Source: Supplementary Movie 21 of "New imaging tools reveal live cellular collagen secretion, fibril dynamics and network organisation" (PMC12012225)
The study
The authors fuse the bright fluorescent protein mNeonGreen to the type I collagen chain Col1α2 (mNG-Col1α2), express it in cultured human cells, and film its transport, secretion and deposition outside the cell.

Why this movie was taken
It is one of the long time-lapse movies of collagen deposited by living Saos-2 osteosarcoma cells, which also make their own unlabelled type I collagen. Cells were transiently transfected, given ascorbic acid for collagen deposition, and kept at 37 °C and 5% CO2. There is a single marker and a single panel. The greyscale is inverted, so darker means more mNG-Col1α2 signal; the cells themselves are not separately labelled. Spinning-disk confocal, 100x oil lens, one image every 5 min (12 per hour). No clock or scale bar is visible in the two frames checked, and the scale of this crop is not known.

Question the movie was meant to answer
How do labelled collagen fibrils change in position, shape and arrangement relative to one another over time, if at all?

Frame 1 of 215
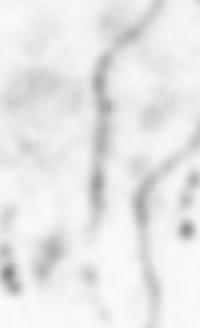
Saos-2 cells are building a type I collagen matrix, and mNG-Col1α2 lets us follow part of it. Normally two α1 chains and one α2 chain fold into a triple helix in the ER, where ascorbate supports the prolyl hydroxylation that stabilises it. The procollagen is secreted, its propeptides are trimmed, and the trimers assemble into fibrils. The tagged α2 presumably joins the cells' own α1 chains, so fibrils are probably mixtures of labelled and unlabelled collagen. Cells can also grip fibrils, typically through integrins linked to actomyosin, and pull or bend them. The movie asks whether deposited fibrils stay put or are moved, reshaped and rearranged.

At the start, assembly is already well under way: two long, continuous mNG-Col1α2 strands run roughly alongside each other without touching. Each could be one fibril or a bundle too fine to resolve. Both bend sharply, which suggests flexible strands that are slack, or held or deflected by unseen cells, rather than straightened under tension. Their signal is uneven, probably reflecting variable label incorporation, thickness or focus. One strand fades to an end between the cells' scattered collagen puncta, which could be short deposits, secretory carriers or internalised collagen; a single frame cannot separate these.

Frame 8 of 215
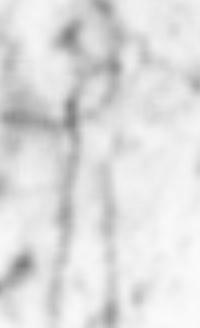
The strands are reshaped within about 35 minutes, so this matrix is pliable even though its strands persist. For the first 20 minutes both keep their overall course and shift slightly together, which could be carriage by a cell or drift of the sample. The left strand's upper part meanwhile curls into a tight arch. Then the change is fast: within two or three frames that arch gives way to a kinked path joining a looped mesh, while the right strand's slanting arm fades and its remaining part lies straighter. Probably unseen cells pulled on or released the upper segments, though breakage or movement out of focus would also fit. The lower segments stay separate and nearly parallel, as if anchored or under tension.

The left strand also seems to lengthen. Its fading lower end moves on step by step between frames 2 and 7, farther than the shared shift explains, and mNG-Col1α2 then stays along the new stretch. Growth at the tip fits this directional advance, although a strand already lying there too dim or out of focus would look similar. The mNG-Col1α2 puncta change position between frames, favouring mobile carriers over fixed deposits for many of them.

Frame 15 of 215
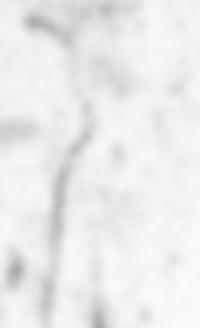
The upper network is pulled about and then largely lost from view, while the lower strand segments hold their places, as if anchored there. Over the first 10 minutes the right strand's signal runs up into the mesh again, so its earlier fading was probably loss of focus or dim label, not breakage. Its upper half then bows away from the left strand and, by frame 14, ends in a smooth hook, suggesting slack or partial release. Meanwhile the left strand's junction with its side branch shifts upward by frame 13, so the contact probably slid or was dragged by an unseen cell.

The last 5 minutes bring the sharpest change: most of the right strand disappears, leaving a lower stub, and the left strand's upper part swings toward the vacated space. Rapid traction or detachment, with fibrils leaving the focal plane, fits better than degradation, which would rarely clear such a length this fast. The generally weaker signal also points to some focus change.

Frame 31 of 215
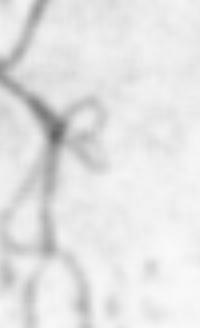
The two strands are repeatedly drawn together and separated, ending as a shared bundle with loops of slack. Within 15 minutes of its near-disappearance, the right lower strand is visible again and meets the left one at a Y-junction. This weakens the earlier suggestion of detachment: it probably left the focal plane. By frame 23 the strands run apart again up to a high contact, and by frame 26 they share a long middle segment once more. Such reversible pairing argues against permanent fusion here, although crossing or wrapping could look similar.

Between frames 23 and 26 the upper bundle swings from one side to the other, probably because unseen cells changed the direction of pull. The lower legs stay roughly in place, consistent with anchorage. Over the last 15 minutes, the node tightens while side loops grow or curl, as expected if traction gathers fibrils and surplus length buckles outward. The node's stronger mNG-Col1α2 signal probably reflects overlapping fibrils, though new deposition or better focus may contribute.

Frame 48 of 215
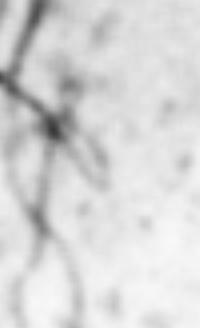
The network now mostly rearranges around a lasting framework: for 85 minutes the upper strand, node and two lower legs keep their connections, unlike the earlier large swings. The unseen cells' pull is probably steadier or more balanced.

Slack is still redistributed locally. Between frames 34 and 37 the node's open upper loop collapses into a short, hooked stub, while the lower loop persists and becomes a narrow hairpin. Folding, twisting or being drawn into the node could all do this. The node itself loosens, shows a small ring at frame 37, spreads into a tangle by frames 39 to 42, then compacts again, so its earlier tightening was reversible.

By frame 42 the lower contact has moved toward the node and looks more like an X-shaped crossing, favouring strands that slide or wrap over fixed fusion. The upper strand's mNG-Col1α2 signal strengthens late, possibly through bundling or added collagen, though background also rises.

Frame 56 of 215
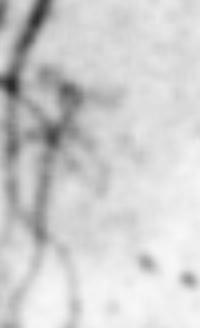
Labelled collagen is probably being added along an existing strand, so the framework is still being built while its paths shift. At frame 49 most mNG-Col1α2 between the upper junction and the node lies in one thick diagonal bundle, and the left strand still bows toward the node. From frame 50 a thicker, blunt-ended segment runs straight down from the junction, and by frames 53 to 55 its front has moved farther along the left strand toward the lower contact. A front that travels in one direction while earlier signal stays behind it suggests growth along a pre-existing strand. A strand peeling sideways off the diagonal, or a tilt in focus, could add to it, because the diagonal thins over the same 10 minutes.

A short bridge still links this path to the node, and the left strand loses its bow, consistent with slack being taken up. The lower contact persists throughout, still acting as an anchor or crossing. Above the node, the stub becomes a stronger hook with a faint sideways extension by frame 56, while the hairpin fades but keeps its outline, favouring defocus or loosening over removal.

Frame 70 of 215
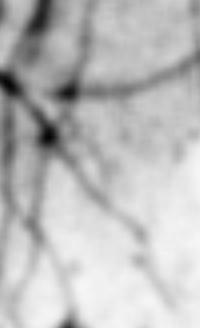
The network extends two strands outward, each advancing tip first, which looks like directional fibril growth. Between frames 58 and 61 the faint extension from the hook lengthens at each 5-minute step into a long mNG-Col1α2 strand reaching sideways; a fainter strand rising from the same spot appears over about 5 minutes around frame 61, too fast to see its direction. From frame 63 another strand leaves the hairpin's tip, and its faint end moves steadily away from the node until it leaves the field by about frame 71. The hairpin is not used up: both its arms and their meeting point remain, so simple unfolding does not explain the new length. Unlabelled or dim strands entering focus, or sliding under a cell's pull, remain possible. Growth here would mean that secreted collagen is being added at or along these ends.

The junction-to-node diagonal strengthens again and lines up with the strand beyond the hairpin, so its earlier thinning was partly reversible. The right strand below the lower contact straightens too, perhaps under tension. From frame 68 the thick upper bundle blurs out short of the junction, perhaps detaching or leaving focus. The lower contact persists.

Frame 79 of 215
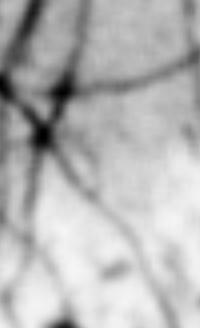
The collagen network settles into a more connected frame, with the node braced to the neighbouring branch point where the sideways strand begins. A faint mNG-Col1α2 link between them becomes continuous by frame 73, is strong by frame 75 and stays. Fibrils sliding into a shared path, or coming into focus, could produce this within 15 to 25 minutes. Added collagen may contribute, but the late rise in background makes intensity alone weak evidence. Late in the interval the left leg also thickens from the node downward, with a fairly distinct lower limit above the contact by frames 78 to 79; that direction hints at collagen being added along it.

The thick upper bundle again reaches the upper junction, clearly by frame 76, so its earlier blurring was probably defocus rather than detachment. The strand beyond the hairpin completes its course out of the field within 5 minutes, and its kink eases into a smooth curve by frame 79, consistent with slack being redistributed under modest tension.

The lower contact persists but sits slightly farther from the node, again favouring a sliding crossing. Most other connections hold, suggesting balanced pull. The puncta still come and go, as expected for mobile carriers.

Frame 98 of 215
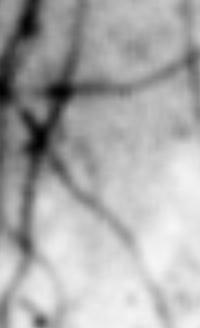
The left leg gains labelled collagen in one direction, the clearest change of these 95 minutes, while the framework keeps its main connections. Its thick mNG-Col1α2 part ends above the lower contact at frame 80, reaches the contact by 82, passes it as a blunt tip at 83 and runs down the left continuation by 86 to 87. The added signal stays, which favours collagen being added along the existing strand over passing carriers; fibrils sliding down that path could look similar.

Individual strands keep flexing. The sideways outgoing strand turns from a smooth arc into a shallow wave by frame 82, then flattens near the branch point by frame 98. The strand beyond the hairpin, now the right leg, is straighter at frames 85 and 92 but bowed at 89 and from 95, so tension or slack probably fluctuates.

Between frames 95 and 98, the upper end of the junction-to-node diagonal fades, leaving a thick stub on the node. It may have slipped, detached or left focus; this path has weakened and recovered before. A dense thickening on the upper bundle by frame 95 compacts, perhaps gathered fibrils or a cell-associated deposit. Dense puncta on the right leg at frame 92 are gone by 95, favouring passing carriers.

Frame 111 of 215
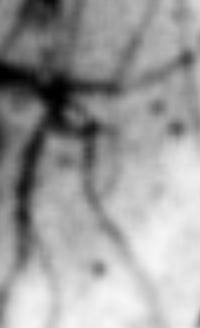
The collagen framework yields abruptly after about an hour of near-stability, probably because an unseen cell pulled hard on its upper part or released it. Until frame 110 the node, branch point and legs keep their layout. The junction-to-node diagonal is continuous again by frame 107, so its earlier fading was probably defocus or thinning rather than lasting detachment.

Within the next 5 minutes, the node and branch point collapse into one dense mass, and a thick mNG-Col1α2 bundle replaces the faint link to the upper junction. The right leg's top is displaced sideways and hangs from a new kink, joined to the mass by a small looped bridge. Such speed favours existing fibrils being gathered and folded over new assembly. The legs' lower courses and the outgoing strand's far end hardly move, consistent with anchorage there.

Meanwhile a new strand extends down from above: its tip appears at frame 108, is partway down at 109 and 110, and meets the outgoing strand at 111. This stepwise advance looks like directional growth, although a strand coming into focus from one end would look similar. Short mNG-Col1α2 rods beside the right leg come and go, and could be mobile fibril fragments or elongated carriers.

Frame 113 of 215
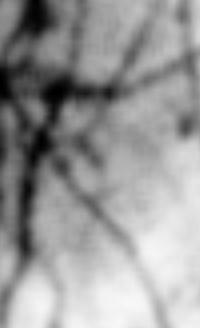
The gathered collagen reopens as fast as it collapsed, so the dense mass was a reversible folding or overlap of strands rather than permanent compaction. Within 5 minutes the network is back close to its earlier layout: an upper knot at the former branch point on the outgoing strand, a lower node on the left leg, and two arms rising from this node to the upper junction and the knot. The right leg loses its kink and looped bridge and again runs as a nearly straight diagonal into the node, with the hairpin's outer arm beside it, consistent with elastic strands returning once unseen cells changed their pull.

By frame 113, the right leg's upper end is a blunt, mNG-Col1α2-rich tip just short of the node. It may have slipped free or dipped out of focus; the leg shows little recoil, so a break under high tension is less likely. The strand that came down from above now begins to show faintly beyond the outgoing strand, so its meeting point looks like a crossing. The thick bundle from upper junction to knot also becomes diffuse, while the node-to-knot arm strengthens, probably through fibrils shifting paths or focus. The left leg's lower fork holds, again suggesting anchorage.

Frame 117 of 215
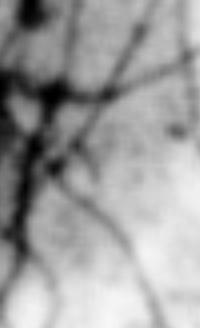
The strand from above keeps extending, crosses the outgoing strand and reaches the right leg's detached top, so the network gains a new cross-link path. Over these 20 minutes its mNG-Col1α2 signal fills in below the crossing, faint at frame 114 and clear by 115 to 117, passing through a dense spot where it meets the hairpin's old arm and ending at the leg's tip. Continued directional growth fits this order best; better focus could exaggerate it. The dense spots sit where strands meet, so they could be overlaps, folds or sites where labelled collagen gathers.

The right leg has meanwhile gone slack. Its nearly straight course relaxes into a gentle curve, while its mNG-Col1α2-rich tip stays just short of the node. That lasting gap favours slipping free over the tip briefly leaving focus, although a dim connection could remain.

The bundle from upper junction to knot becomes distinct again, so its earlier diffuseness was probably defocus. Meanwhile the node-to-knot arm thins just above the node. The left leg's fork holds, again consistent with anchorage.

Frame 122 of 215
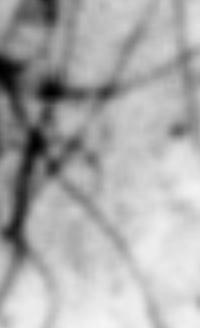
The strand from above now reaches the left leg, completing a long diagonal across the network. From frame 118 a faint mNG-Col1α2 path leads on past the right leg's tip to the left leg, in line with the strand above, and it is clear at frame 120. It began at the upper border only 50 to 60 minutes ago, so growth at its leading end remains the simplest reading. The right leg's tip sits on this path, which means the link beside it is probably this passing strand and not the leg reattaching. The stretch between the two dense spots thickens by frames 119 to 121, and the leg's upper part straightens, consistent with slack being taken up.

Elsewhere the network keeps its frame while signal shifts between neighbouring paths. The node-to-knot arm is strong between frames 118 and 120, then thins by 122, while the junction-to-node arm does the reverse. Such alternation every 5 minutes suggests focus or fibrils crossing at different depths. At frame 122 the junction shifts upward and the bundle linking it to the knot largely disappears, which could mean a local pull or release, or defocus.

One dense punctum beside the network stays put throughout, as expected of a deposit or a held carrier.

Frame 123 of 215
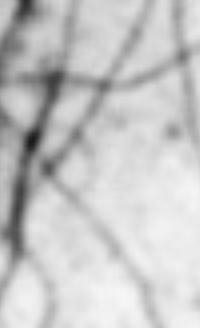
The collagen network switches its main path within 5 minutes, probably because unseen cells moved or released the upper junction and shifted the pull onto the node-to-knot arm. The dense junction is no longer seen at its old position, and its arm to the node shrinks to a faint remnant. The node-to-knot arm becomes thick, continuous and nearly in line with the left leg, consistent with fibrils being pulled straight. The compact knot opens out and loses about two thirds of its mNG-Col1α2 contrast, and the outgoing strand now appears to continue past it. Thin strands nearby keep their contrast, so a simple change in exposure does not explain this. Much of the knot's signal was probably folded or overlapping fibrils, or collagen in a cell lying against them; the haze around it drops too.

The strand from above now runs continuously across the outgoing strand and through the second dense spot to the right leg's tip, so the outgoing strand's kink is probably a crossing. It still leads on faintly toward the left leg, while no separate bridge joins the tip to the node. The left leg's fork holds, again suggesting anchorage.

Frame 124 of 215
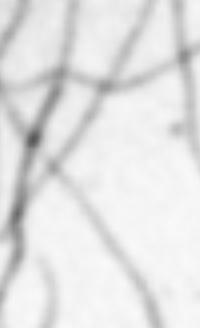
The collagen network relaxes slightly but keeps its layout, consistent with unseen cells easing their pull rather than dismantling it. The left leg, nearly straight 5 minutes ago, now bends above its fork and loses about 40% of its contrast, while the outgoing strand rises into a shallow arch where it crosses the node-to-knot arm. The former knot has thinned to a simple crossing. Dense signal at the upper edge also gives way to a plain strand, background haze drops everywhere and puncta become scarcer, yet thin fibrils stay about as strong as before. A collagen-containing cell moving away from this plane fits that pattern better than an overall contrast change, though a focus shift away from the cell would also do it. Some earlier thickness of the bundles may therefore have been cell-associated collagen.

The junction-to-node arm is clear again, so its shrinkage to a remnant was probably dimming or defocus. The strand from above plainly passes the right leg's tip and meets the left leg. The fork's right arm now fades short of the left leg, perhaps slipping or leaving focus, which weakens the case for firm anchorage there.

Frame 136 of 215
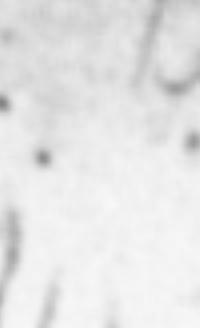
The collagen network first settles into a simpler layout, then largely leaves view from the top down, probably because an unseen cell dragged it away or pushed it out of the focal plane. Within 10 minutes the junction-to-node arm and the dense node disappear, while the outgoing strand drops from an arch into a sag with a dense crossing on the left leg. That node may have slid up to the crossing or come apart. The strand from above runs straight into the left leg, and the right leg no longer tugs on it: the leg straightens and fades from its upper end, as if its hold there was lost.

This layout holds until frame 132, almost without puncta. By frame 134 the upper strands are fading or cut short, and 10 minutes later only lower stubs and a few upper pieces remain, one hooked as if slack. Upper haze and new mNG-Col1α2 puncta at frame 136 suggest a collagen-containing cell moving in, though defocus could contribute. Such rapid loss makes degradation unlikely; the lower left stub again suggests anchorage.

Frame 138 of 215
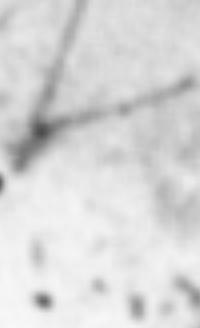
The collagen returns to view as a new arrangement, with its upper pieces gathered into a V, probably because an unseen cell is hauling them toward where the left leg used to run. Within 5 minutes the upper strand and a second strand, perhaps the former slack hook, converge on a broad, diffuse bundle. In the next 5 minutes the meeting point moves farther that way and becomes dense, with a short, thick tail beyond it. Both arms then run nearly straight, as expected if traction takes up slack. The dense mNG-Col1α2 signal is more likely overlapping fibrils than new assembly at this speed, although better focus contributes.

The left lower stub is gone by frame 137 and its neighbour by 138, so the last note's case for lasting anchorage there is weaker; they may have been dragged along or left focus. The neighbour stayed in place at frame 137, which argues against simple sample drift over that step. New short rods and puncta below could be mobile carriers or fibril fragments.

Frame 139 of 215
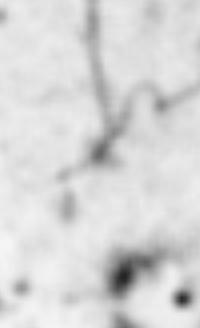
The pull that gathered the collagen into a V lets go within 5 minutes, and the arms go slack. The meeting point springs back toward the side arm, and that arm, straight at frame 138, buckles into a tight arch ending at a dense spot. If this is the same spot seen along the arm before, the strand between it and the meeting point has kept about the same length, so it was folded as its ends came closer, not shortened or broken. The upper arm moves far less at its top than at its base, which argues against simple sample drift. The gathered fibrils stay together, but their thick tail becomes a compact node with a thin trailing strand, perhaps as a cell lost its grip on them.

Below, a very dense, curved mNG-Col1α2 mass appears around a clear area. At this speed it is more likely a collagen-loaded cell or part of one moving into view than newly assembled matrix, and such a cell could have shifted the pull.

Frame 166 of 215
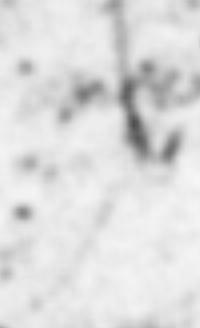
The collagen relaxes into a compact, looped bundle that then largely keeps its shape for over an hour, probably because the cell that hauled it away has let go. Already by frame 140, 5 minutes on, the V has closed into one upright bundle beside the side arm, which is curled into a loop above; a second, fainter loop forms below by frame 145. The dense spot on the side arm stays in place until at least frame 161, arguing against simple sample drift and suggesting anchorage nearby. The curved mNG-Col1α2 mass is also gone by frame 140, supporting a passing cell over deposited matrix.

The lower strands spread apart by frame 157 and draw together again by 161, so the bundle still opens and closes. Dense mNG-Col1α2 puncta become frequent from about frame 159 and touch the bundle only briefly. At frame 166 its lower half is thick and dense, a rod lies along the loop's outer side, and puncta cluster around the side arm. A collagen-loaded cell may be arriving; fresh deposition is possible but unproven. A faint straight strand below could be a fibril entering focus.

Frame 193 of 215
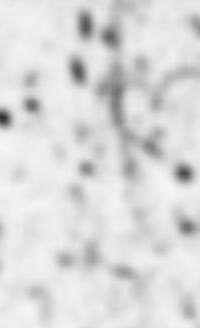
The collagen bundle mostly keeps its form for over two hours: the upright strand, side arm and lower fork remain, so the cells' pull is probably weak or balanced. The thickened lower half and rod of frame 166 are gone 5 minutes later, leaving finer forked strands, which argues against lasting deposition there and favours passing carriers or temporary folding.

The loop slowly loosens. Its rounded lower end fades after frame 175, while by frame 184 the side arm arches into a hook, with only a faint link to the bundle. Slack or partial slipping would fit, though defocus could hide the connection.

At frame 189 the bundle briefly kinks toward a segmented strand leading to a cluster of puncta; by frame 191 the strand is gone and the bundle is straighter. A cell process may have tugged it, but this is a guess. Dense mNG-Col1α2 puncta become more numerous from about frame 184 without holding position, suggesting carriers in a collagen-loaded cell nearby.

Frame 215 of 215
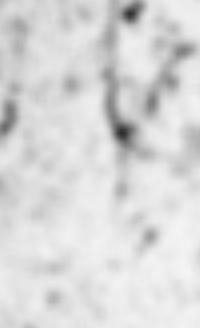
The collagen bundle ends the movie in a quiet phase: for 110 minutes the upright strand, side arm and fork stay recognisable, so the cells' pull is probably weak or balanced. The arch joining side arm to bundle is clear again at frames 197, 200 and 208, so the previous note's partial slipping is unlikely; the link had probably dimmed or left focus.

The side arm still reshapes. Between frames 204 and 208 its arch straightens into a diagonal, while its hooked tip barely moves, consistent with slack being drawn outward around a held point. The fork's outer branch shows as a long sweeping curve at frames 206 to 207 and again at 211, but shorter in between and at the end, so its length probably varies with focus and growth is not shown.

Dense mNG-Col1α2 spots on the bundle change place or vanish between frames, favouring passing carriers over lasting deposition; the final one at the fork cannot be judged. Some off-bundle puncta have tails, perhaps tubular carriers. Overall, these fibrils persist but are repeatedly bent, gathered and released, probably by cells.

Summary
Saos-2 cells secrete type I collagen that assembles outside the cell into fibrils, and mNG-Col1α2 marks those that took up the tagged chain. The cells are unlabelled, so their pull is inferred. Two separate, bent strands were present at the start. Over the first 2.5 h (frames 1-31) they swung, left view, returned and paired reversibly. A framework of junctions and legs then lasted until about 9 h. During this phase strands also extended tip first (frames 57-71), signal spread in one direction along existing strands (49-56, 78-87), and a new strand crossed the network from above (108-120). These look like fibril growth. Between frames 110 and 112 (9.1-9.3 h) the node collapsed into a dense mass and reopened. From about 11 h most of the network left view (frame 136), and the remaining or returning strands were gathered into a V (frame 138), which let go within 5 min. The resulting bundle reshaped slowly until the end (17.8 h). Strands thus persisted for hours, probably grew, and were repeatedly bent, gathered and released.

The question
Partly answered. Labelled fibrils clearly change position, shape and arrangement. Strands swing sideways (frames 23-26), buckle and straighten (123-124, 138-139), meet and separate (15-31), and extend across one another (57-71, 108-120). Different parts move unequally: the lower legs held while the upper network collapsed (110-111), and the V's upper arm moved less at its top than its base (138-139). Sample drift alone cannot explain this. Change is episodic, with quieter periods between (88-107, 171-215). The movie does not show what moves the fibrils, and one focal plane cannot separate detachment or growth from strands entering and leaving focus. Net deposition is therefore not measured: total signal rose mid-movie, then fell as haze cleared and the network left view. After frame 136, strand identity is uncertain, so continuous tracking from start to end is not possible.

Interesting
1. Several strands appear to grow directionally, by tip advance or as a thickening front along an older strand. The hairpin kept both arms while a new strand left its tip, so unfolding alone does not supply the length. The tip advanced roughly twice as fast as in the authors' linear-growth movie, if both are shown at the same scale. Moderately sure. Test: pulse-label or photoconvert collagen to separate new from old, with z-stacks.

2. Rearrangement comes in bursts of 5-10 min between long quiet periods (frames 110-112, 137-140). Episodic traction or passing cells could cause this; moving osteoblasts are known to deform collagen fibrils (PMC6759523). Moderately sure of the pattern, unsure of the cause. Test: label membrane and actin, and add blebbistatin or integrin-blocking antibody.

3. Several contacts slid, opened or proved to be crossings (frames 39-42, 76-79, 123-124). Many junctions may be overlaps rather than fusions, letting the network reshape without breaking. Moderately sure. Test: follow one photoconverted strand through a contact, correlate with electron microscopy, and inhibit lysyl oxidase.

4. Dense puncta and short rods touched bundles, usually without lasting thickening (frames 92-95, 166-167, 197-215). They could be secretory carriers, internalised collagen (Saos-2 cells can take collagen up, PMC12595305) or fibril fragments. Sure they are transient, unsure what they are. Test: co-label carriers and lysosomes, and use a non-permeant antibody against mNeonGreen.

